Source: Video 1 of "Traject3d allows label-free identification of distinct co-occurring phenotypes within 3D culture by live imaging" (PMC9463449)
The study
The authors grow human PC3 prostate cancer cells and PC3-derived lines as spheroids on a thin matrix layer, film them label-free by phase contrast (10x, IncuCyte) every hour for days, and track each object. Size, shape and movement features are clustered by software into lettered states (A-P), and sequences of states over time into numbered trajectories.

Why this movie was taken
It is one of 23 animations, one per trajectory; this is trajectory 1. Panels, left to right: motif, where letter height is the proportion of spheroids in each state per 12-hour interval; state space (PCA of mean features), with an outline for each state and grey lines and circles for the proportion moving between or staying in states; phase image of one spheroid chosen by computer as representative, its outline coloured by current state (H magenta, C yellow, K dark blue, M black in the motif); plot of Area (red), Displacement (green) and DistanceTraveled (blue) against frame number. Printed clock 1 to 96 hrs; no scale bar. The exact line or treatment of this spheroid is not stated.

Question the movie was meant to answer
Which states do spheroids of this trajectory occupy over time, and how do their size and movement behave?

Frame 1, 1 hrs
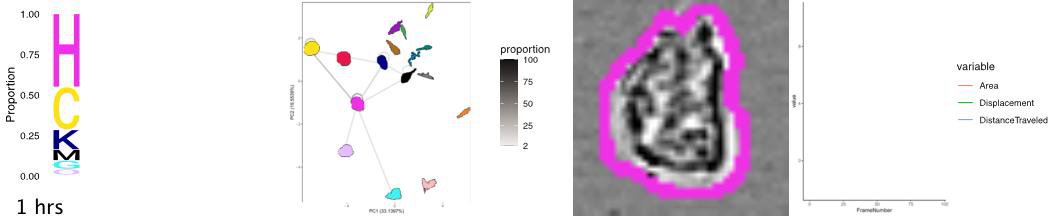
An object classed as a spheroid of PC3-family prostate cancer cells is sitting on a thin matrix layer. The shape of such a group depends on a balance: cell-cell adhesion and cortical actomyosin tension compact it, while integrin-based grip and actin-driven protrusion let edge cells spread, invade or drag it along. Proliferation adds bulk over days. PC3 cells come from a bone metastasis and lack PTEN (PMC5473753). In other 3D work most move as elongated, N-cadherin-joined clusters although they lack α-catenin, while an E-cadherin-rich subclone stays round and still (PMC3554680), so the type of adhesion matters as well as its strength. The experiment asks whether spheroids pass through recurring shape and movement states in ordered sequences, and what size and motility accompany this one.

At 1 h the representative object is in state H, compact but not round: it is longer than wide, with one straight flank and a notched narrow end. Its mottled interior could be several packed cells, though phase contrast does not resolve borders. In a closely related assay PC3 cells are plated singly a few hours before filming (PMC9997661), and several other trajectories open with smooth, rounded cells, so a damaged cell, a clump or debris is also possible here. Across the trajectory H holds about 45%, C about a quarter and K about an eighth, so this population starts mixed. Growth and movement cannot yet be judged.

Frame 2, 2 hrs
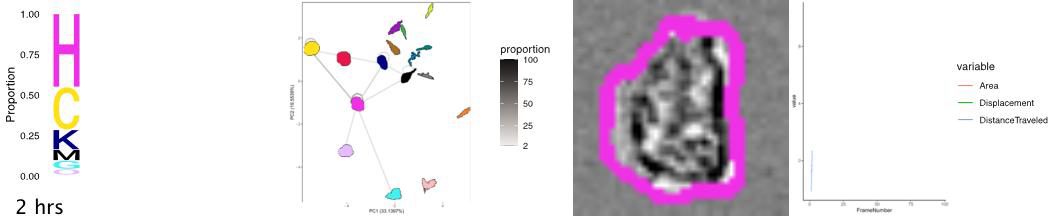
The object keeps its internal arrangement while only the contour drawn around it changes. The mottled pattern is almost the same as an hour ago, so if these are living cells they have kept their neighbours. At the narrow end the contour is flatter and sits closer to the body, but the two dark marks beneath it remain in place. Edge cells could be extending or withdrawing actin-based protrusions there, yet nothing inside moves with the contour, so a shift in how the bright phase halo is outlined is likelier. Nothing here supports invasion.

The first DistanceTraveled segment rises, but it starts from the same low value in other trajectories, as expected because the first image has no earlier position to measure from. The rise therefore does not show that this object moved. It remains in H.

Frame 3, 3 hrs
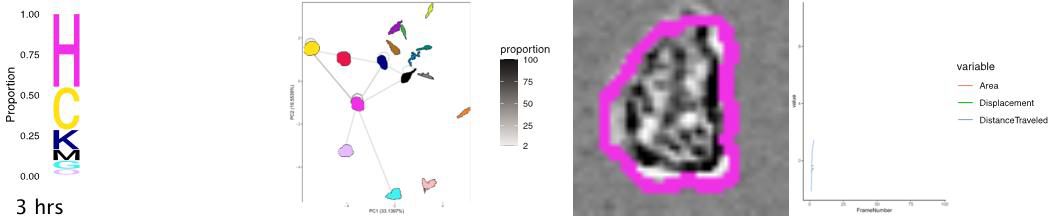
The object holds its form for another hour, and its contour changes again without a matching change inside. The drawn edge now runs as an even slope down one shoulder and the small notch at the tip has gone. The dark marks at the tip and the bright patch near the broad base have not moved relative to one another. If edge cells had withdrawn protrusions under cortical tension, or a loose cell had been pulled in, the tissue at the tip should have been rearranged, so an outlining effect is the better reading. No strand has formed.

The object stays in H. DistanceTraveled climbs steeply, but it does so at this same hour in other trajectories, so the rise probably comes from something shared, such as image alignment after plate or stage movement, and not from cells crawling. One hour shows no growth.

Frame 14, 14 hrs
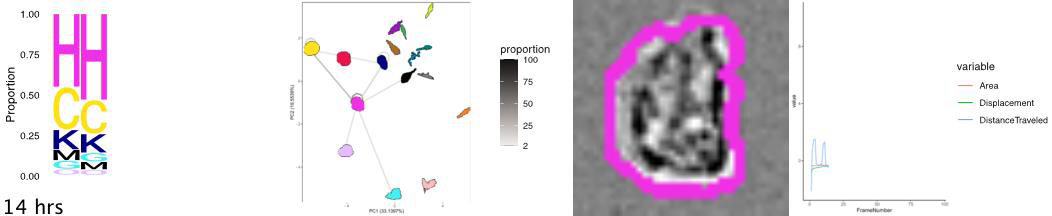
The object remains fixed in form: over 11 hours nothing inside it rearranges, no strand invades, and it does not enlarge. The same bright and dark patches near the broad base persist at 14 h, after blurring around 9-10 h that looks like a focus change. Strong adhesion and low traction could keep living cells this still. However, the representative of another trajectory already shows two lobes by this hour, as after a division, so the absence of change here also raises the possibility of a dormant or dead clump, or debris.

DistanceTraveled spikes near 3-4 h and again near 10-11 h. Both spikes appear at the same hours in other trajectories, which fits a shared registration or plate-movement effect better than migration. The curves also include negative values and are nearly alike between trajectories, so they are probably standardised averages for the trajectory and say little about this object.

Notches at the narrow end come and go without lasting change inside, so outlining explains them best. The object stays in H, and across the trajectory H rises to just over half as C shrinks.

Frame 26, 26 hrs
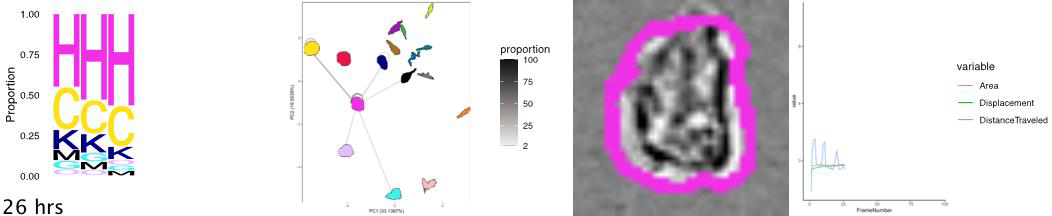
The object shows no sign of growth, division or rearrangement for another 12 hours. The bright patch and dark spots near the broad base keep the same arrangement at 26 h, and dents in the contour appear and vanish within hours. Representatives of several other trajectories have reworked most of their internal texture over a similar day, whereas this one is nearly identical to its earlier self. Cells locked together by adhesion and out of cycle could look like this, but so could a dead clump or a piece of debris, and phase contrast cannot choose between them. PC3 monolayers have been reported to double in about 24 h (PMC9913494), so a dividing group should have changed visibly.

DistanceTraveled makes a smaller spike near 20 h, again shared with other trajectories, so it does not report migration here.

Across the trajectory H reaches its highest share so far, about 57%, while K shrinks to about 7% and C recovers to a quarter. Spheroids may be feeding into H from several states, as links to C, K and M are drawn.

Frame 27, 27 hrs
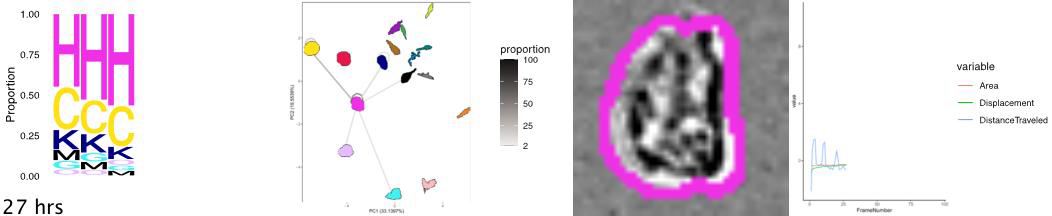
The object does not change over this hour. The bright patch, the dark spots beside it and the dark rim along one flank shift together by a small amount and keep their spacing, as expected when the crop is re-centred on a redrawn outline. A nudge of the whole object on its matrix would look the same, but no new DistanceTraveled spike favours it.

The contour is smoother along the shoulder where it was indented, while the tissue beneath shows no matching rearrangement, so this is probably outlining and not cortical contraction. The object remains in H, with no sign of invasion or growth. The stillness is compatible with tightly adherent, resting cells but does not show that adhesion or tension is active.

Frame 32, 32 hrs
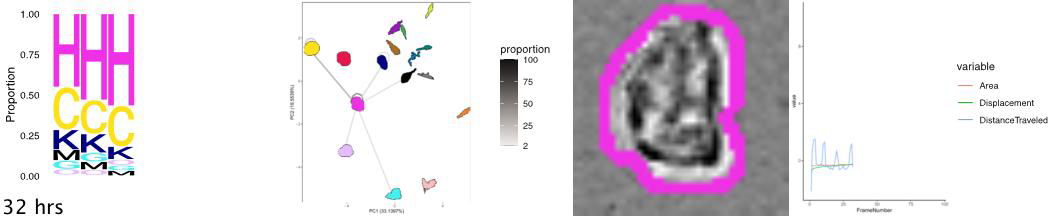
The object stays unchanged in state H. The bright patch near the broad base keeps its place between the darker regions, and the spots beneath it blur at 28 h, sharpen at 29-31 h and blur again at 32 h, which fits focus change better than cells exchanging places.

The flank beside that patch is indented at 32 h, where the dark rim is also interrupted. The contour has stepped or dipped near this level in many frames since the first hour, so it probably marks a fixed feature of the object: a shallow cleft where two cells meet, or simply an irregularity in its surface. A weak phase halo at that spot would draw the outline inward. Dents at the narrow end still come and go, and no strand emerges.

DistanceTraveled spikes near 30-31 h and falls back by 32 h. The same spike at the same hour in other trajectories points to a shared imaging or plate effect and not to movement by these cells. No growth is visible.

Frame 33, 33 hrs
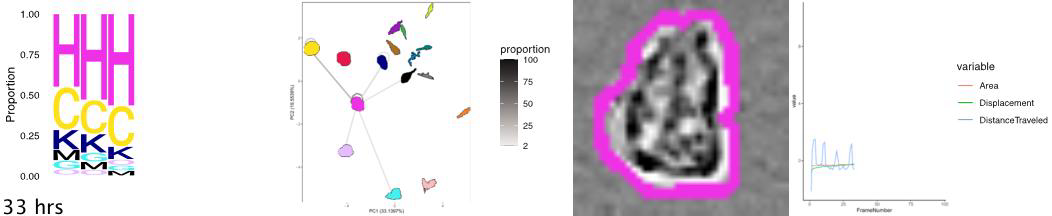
The object remains unchanged in state H, with no sign of cells separating or exchanging neighbours. The bright patch near the broad base, the dark flank and the dark basal edge move together within the crop and nearly keep their spacing. DistanceTraveled shows no new spike, so re-centring on a redrawn outline is a likelier cause than crawling.

The dark spots beneath the bright patch, blurred an hour ago, are distinct again in the same arrangement, which supports focus change over cells leaving and returning.

The contour now cuts in at the shoulder, making the narrow end look more tapered, while the cut at the basal corner has filled. Edge cells could be contracting in one place and relaxing in another, but the fixed interior makes halo-driven outlining the better explanation. No strand emerges and nothing enlarges.

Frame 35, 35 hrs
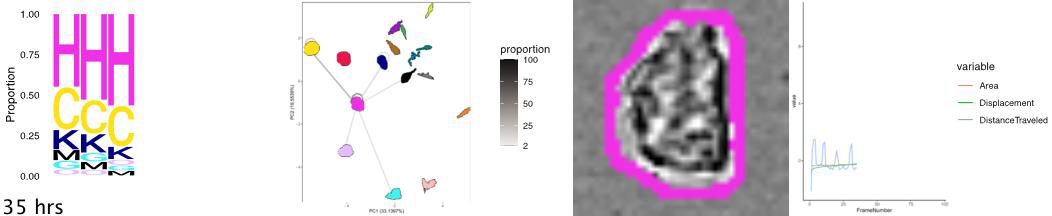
The object remains unchanged in state H, with its internal landmarks in order: the two bright patches near the broad base keep their places between the dark flanks.

The flank indentation has filled at 34 h and 35 h, and the dark rim runs more continuously there by 35 h. Whatever fixed irregularity lies at that level, the depth of the dent drawn there varies from hour to hour, which fits a locally weak halo and gives no sign of a cleft opening.

Beneath one bright patch the separate dark spots soften at 34 h and appear as a short bar by 35 h. The same bar was present in sharp frames at 11 and 17 h, so a change of focal plane through the same structure explains it better than a shift of cells or contents. The opposite shoulder shows more texture in this sharp frame, again probably focus and not an edge cell spreading.

DistanceTraveled shows no new spike, and no growth is visible.

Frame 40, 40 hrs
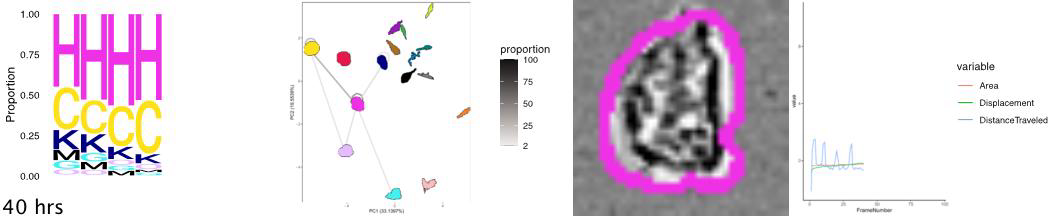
The object remains unchanged in state H for five more hours. The two bright patches near the broad base keep their places, no strand emerges, and the body does not enlarge. Living cells would need to be tightly bound and out of cycle to stay this fixed; a dead clump or debris would do so without any such control.

The dark bar beneath one patch blurs at 37 h, resolves into two spots at 39 h and nearly merges again by 40 h, returning to forms seen before, as expected from changing focus. The textured shoulder also fades in softer frames.

A sharp notch cuts the flank near the base at 40 h. The dark rim beneath stays mostly continuous while the halo breaks, favouring an outlining effect.

DistanceTraveled stays low. In the new 12-hour interval C rises to about a third while H is still just over half and K shrinks to about 5%, so the population favours H and C without converging on H alone.

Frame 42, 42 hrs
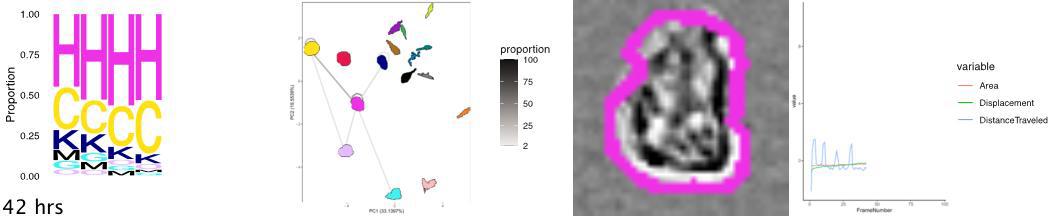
The object remains unchanged in state H. The two bright patches near the broad base stay in place, and the dark spots beneath one of them soften at 41 h and separate again at 42 h, again like changing focus and not rearrangement.

The sharp notch on the flank near the base is gone at 41 h, so it was not a lasting split. The dark rim thins near the level of the recurrent step at 41 h and breaks at 42 h, where a shallow dent returns. The rim is weaker at this level than elsewhere on the same flank, so a fixed feature, perhaps a junction between two edge cells or a surface irregularity, remains plausible.

The shoulder is indented at 42 h, much as at 33 h and 39 h, while the dark flank inside persists. A thin, low-contrast edge there could repeatedly mislead the outline; contraction would need to persist and move the tissue inside.

DistanceTraveled shows no spike, and neither growth nor migration is visible.

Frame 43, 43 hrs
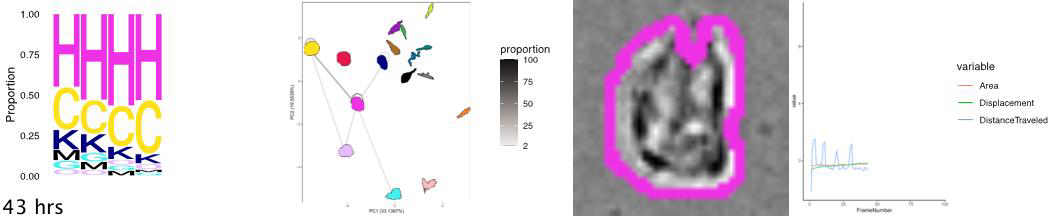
The object remains unchanged in state H, despite a deep V-shaped notch now drawn into its narrow end. The dark spots on either side of that notch, the two bright patches near the broad base and the dark spot between them shift together slightly and nearly keep their spacing, so nothing has moved inside. The whole image is softer at this hour, and the notch crosses tissue that was grey and low in contrast an hour ago, which suggests that a weak halo let the outline fall inward. A real cleft at the tip is possible, but the drawn line hides the tissue there and persistence would be needed.

The shoulder indentation has filled within the hour, which weakens local contraction as its cause. The opposite flank stays dented near the base, at the level of the recurrent step.

DistanceTraveled shows no spike, and neither growth nor migration is visible.

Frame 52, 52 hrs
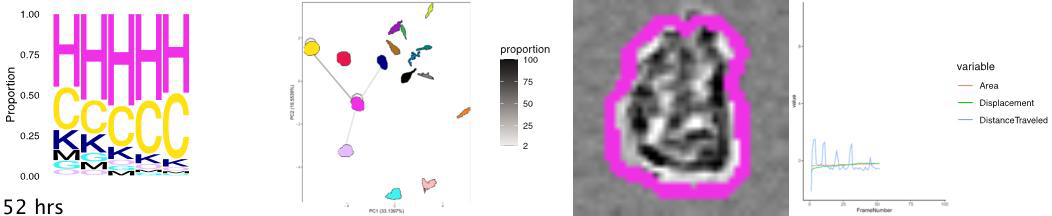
The object remains unchanged in state H through nine more hours. The deep notch at the narrow end is already mostly filled by 44 h, with continuous tissue between the two dark spots that flanked it, so it was not a lasting cleft. A shallower dent returns there at 51-52 h, perhaps because the edge is thin and its halo weak.

The shoulder indents at 45 h, fills at 46-47 h and is indented again at 49-52 h, while the dark spots inside hold their arrangement. That argues against a steadily contracting edge. The spots beneath the basal bright patch merge into a bar again at 52 h, as in earlier focus changes.

DistanceTraveled makes a small spike at 45 h and has fallen back before the deeply notched outline at 49 h, so that outline did not cause it. The curve is probably an average for the trajectory, so it need not report this object at all.

Across the trajectory C grows to about 40% while H stays near half and K shrinks to about 4%. Links now join H mainly with C, and less with K and one minor state, so most exchange is between H and C.

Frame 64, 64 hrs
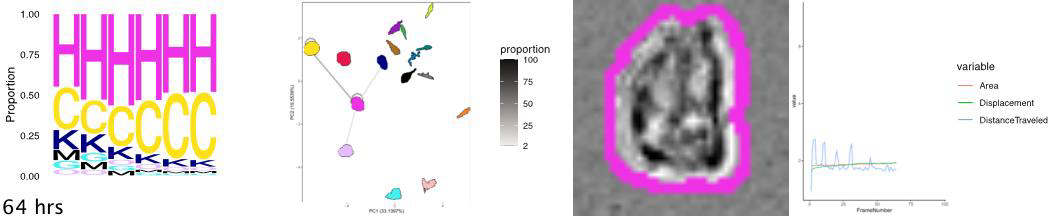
The object remains unchanged in state H through another 12 hours. The basal bright patches keep their places, while the marks beneath one of them alternate between a bar and separate spots, fitting focus change better than rearrangement. No division or enlargement is seen, although representatives of other trajectories have grown and reorganised over the same days. A resting group of cells is therefore only one reading; a dead clump or debris fits as well.

The flank near the base behaves differently from the rest of the margin. Its contour dips or steps at about the same level in most frames from 54 to 64 h, and the dark rim thins or breaks there, which points to a fixed irregularity, possibly a junction between two edge cells. It does not deepen. The opposite basal corner is cut in deeply at 54 h but filled by 55 h, and the shoulder still fluctuates.

DistanceTraveled stays low. Across the trajectory H holds just under half, C stays close behind at about 42% and K remains minor, suggesting the mix is levelling off.

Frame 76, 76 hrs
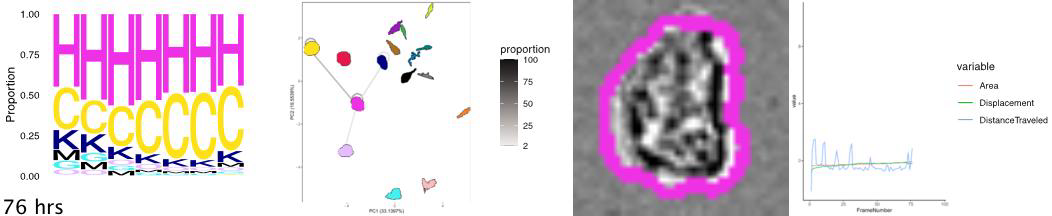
The object is classed as C for a single hour at 65 h and is back in H at 66 h, without any change in its body. At 65 h the outline cuts in at both the shoulder and the upper flank, while the interior pattern is the same before, during and after. The switch is therefore probably a change of label caused by the drawn contour, and not a change of cell behaviour. H and C must lie close together for an outline like this one, so some of the exchange between them across the population could have the same cause.

Otherwise the object stays fixed. The basal bright patches persist, and the marks beneath one of them change sharpness with focus. The flank keeps stepping at its usual level, and the rim thins or kinks there at 68-71 h and 75-76 h without opening. Dents at the narrow end and shoulder come and go.

DistanceTraveled spikes at 73 h and starts a second, larger rise at 75-76 h. Both occur at the same hours in other trajectories, so a shared imaging or plate effect is likelier than movement.

Across the trajectory H slips to about 45%, C holds near 40% and K recovers to about 7%.

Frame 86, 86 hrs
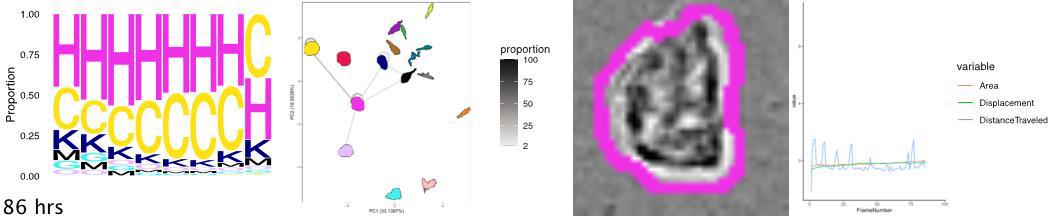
The trajectory's population shifts away from H, while the representative object does not change state. In the newest 12-hour interval H falls to a little over a third. C becomes the commonest state at about 40%, but only because H has shrunk: its own share is almost the same as in the interval before. K rises to about 11% and M also gains, and links joining M to H and K return. H has been slipping from its peak in the 25-36 h interval, so this is the largest step in a longer decline. Growth, altered adhesion or late nutrient limits could drive it, but the state letters cannot say which.

In this object the basal bright patches persist. The spots beneath one of them separate at 83 h and blur or merge at 84-86 h as contrast drops, fitting focus change. The flank contour steps at its usual level, deeply at 81 h, without an opening in the body, while the narrow end and shoulder still fluctuate.

DistanceTraveled peaks at 77 h, about as high as its early spikes and at the same hour in other trajectories, then falls back. No growth is visible in the body.

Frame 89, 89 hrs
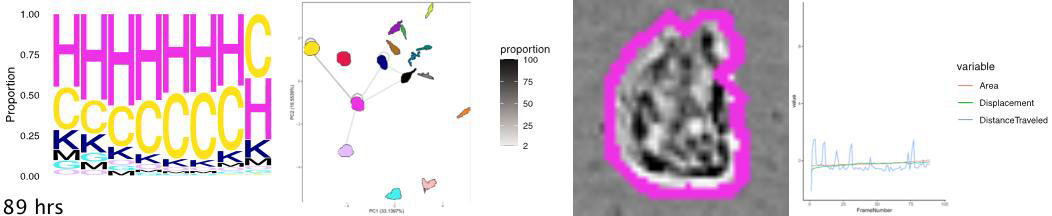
The object changes inside for the first time at 88 h. A bright spot appears within the dark basal corner, where the tissue had stayed dark throughout, and it is still there at 89 h. The rest of the interior keeps its pattern, so this is not a general focus shift. The corner may be swelling, lifting or losing material, or a small vesicle or particle may have appeared; if these are living cells, blebbing or the death of one cell would also fit. Phase contrast cannot tell these apart.

Next to it, the rim at the level of the recurrent flank step is kinked or broken at 87-89 h. At 89 h a sharper notch appears higher on the same flank, but a weak halo could pull the outline inward there, and one frame cannot show separation. The marks beneath the basal bright patch separate at 87 h, blur at 88 h and separate again at 89 h, which still fits changing focus.

The object remains in H although C is now the commonest state in its trajectory. DistanceTraveled stays low. The plotted Area creeps up very slightly over the record, but that curve is probably a trajectory average, and this object's internal pattern has not enlarged.

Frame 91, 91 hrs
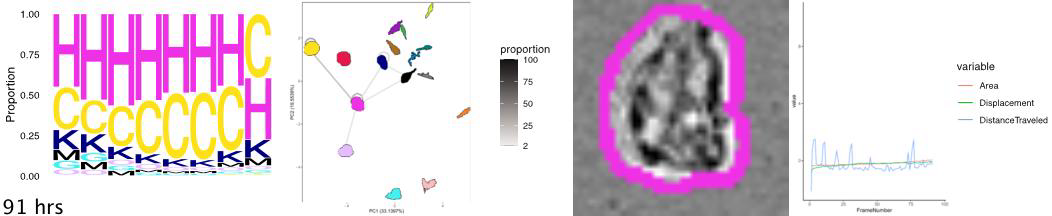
The change at the basal corner persists: the bright spot that appeared there at 88 h is still present at 90 and 91 h, while the rest of the interior keeps its old pattern. A spot that outlasts several changes of focus is probably a real local alteration, such as a bleb, a vesicle or the corner lifting or breaking down, though its nature is unknown.

The neighbouring flank is also altered. The rim breaks at the level of the recurrent step and resumes slightly farther out at both 90 and 91 h, and the contour notches there at 91 h. No gap opens through the body. The higher flank notch seen at 89 h is gone by 90 h, with an unbroken dark rim beneath, so a weak halo explains that one better than a junction between cells.

The narrow end goes from notched to sloped to a smooth dome within two hours while the dark marks beneath persist, so outlining explains this better than cells retracting. The object remains in H, and DistanceTraveled, which begins to rise only at 91 h, gives no evidence of sustained migration.

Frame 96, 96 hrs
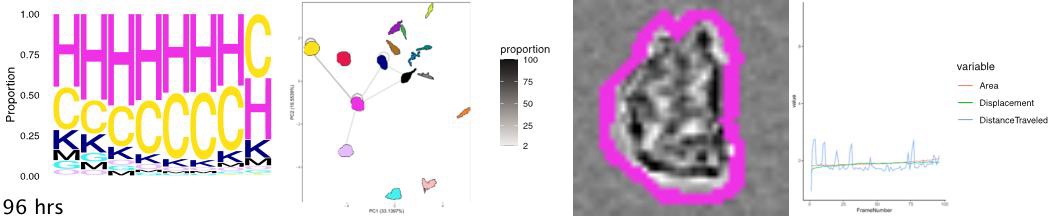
The object ends the four-day record almost as it began, except at one basal corner and the flank beside it. The bright spot that appeared there at 88 h persists to 96 h beside a now prominent dark spot, and the adjacent rim is displaced outward or broken from 92 to 96 h. Local likeness to the earlier pattern falls at this corner but not elsewhere, so something there has really altered, perhaps a bleb, the death of one cell or loosening material.

The rest of the body keeps its pattern and has not enlarged. The tip is notched again at 96 h between two dark marks, as in many earlier hours, which suggests a shallow fixed groove or a spot where the halo is weak. Nothing invades. Such fixity over four days fits a non-growing or non-living object at least as well as a tightly adherent, resting spheroid.

DistanceTraveled bumps near 92 h and 96 h, as in other trajectories, so this is not evidence of migration here. The plotted Area and Displacement end slightly above their early levels. The trajectory's mix is unchanged since 85 h, with C just ahead of H, so this object in H represents the trajectory's earlier phase better than its end.

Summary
A PC3-family spheroid normally keeps or loses its form through a balance: cell-cell adhesion and cortical actomyosin compact the group, integrin grip and actin protrusion let it spread, and division adds bulk. The representative object shows almost none of this activity. For about 87 hours its internal pattern stays fixed, blurring and returning with focus. No strand grows and nothing divides visibly. Its outlined area changes by only about 3%, and the pattern inside does not enlarge. The contour notches and fills repeatedly without matching change inside, so most edge changes are outlining effects. Its one clear alteration comes late: from 88 h a bright spot persists in one basal corner and the adjacent rim is displaced. It is classed H in every hour except 65 h, when it is C for a single frame.

Five representatives of other trajectories grow 1.3- to 5.8-fold in outlined area and rework their texture. This object may therefore be dormant, dead or debris, and cohesion by adhesion cannot be concluded from it.

The wider trajectory was less static. H rose from about 45% to 57% in the 25-36 h interval, then slipped to about 38% in the last. C rose from about a quarter to 40%, and K fell and then partly recovered.

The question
The movie answers it partly. Trajectory 1 is dominated by H, with C second and K, M and others minor. The strongest links run between H and C throughout. In the 85-96 h interval C slightly leads, because H shrinks while C stays level and K and M gain.

Area and Displacement climb very slowly. DistanceTraveled is low apart from brief spikes near 3-4, 10-11, 20, 31, 45, 73 and 77 h, with small bumps at 92 and 96 h. Nearly all recur at the same hours in other trajectories, so they probably reflect image registration or plate handling, not migration.

Limits remain. The plotted values go below zero and the curves closely resemble those of other trajectories, so they are probably standardised trajectory averages and cannot be assigned to this object. One object almost always in H cannot show the exchanges.

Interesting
First, the representative is nearly frozen: its interior is as similar after 72 h as after 1 h, although PC3 monolayers can double in about 24 h (PMC9913494). Quiescence, death or debris could explain this. Confidence in the stillness is high, in the cause low. A nuclear label, a death dye and a FUCCI reporter would separate these. If non-living objects pass into H, part of its apparent stability may not be cell behaviour.

Second, the one-hour switch to C at 65 h accompanies a changed outline and an unchanged body. Some population exchange between H and C could be such label flicker. Confidence is high for this object and unknown for the population. Re-segmenting the same images and requiring states to last several hours would test it.

Third, the lower flank steps at one level from the first hour, and the corner beside it alters from 88 h. A junction between cells and late death of one of them would fit, as would a fragment breaking down. Confidence is high for the change and low for its cause. Membrane and cadherin imaging with a death dye would test it; N-cadherin should be included, because most PC3 cells carry it and few carry E-cadherin (PMC3554680).

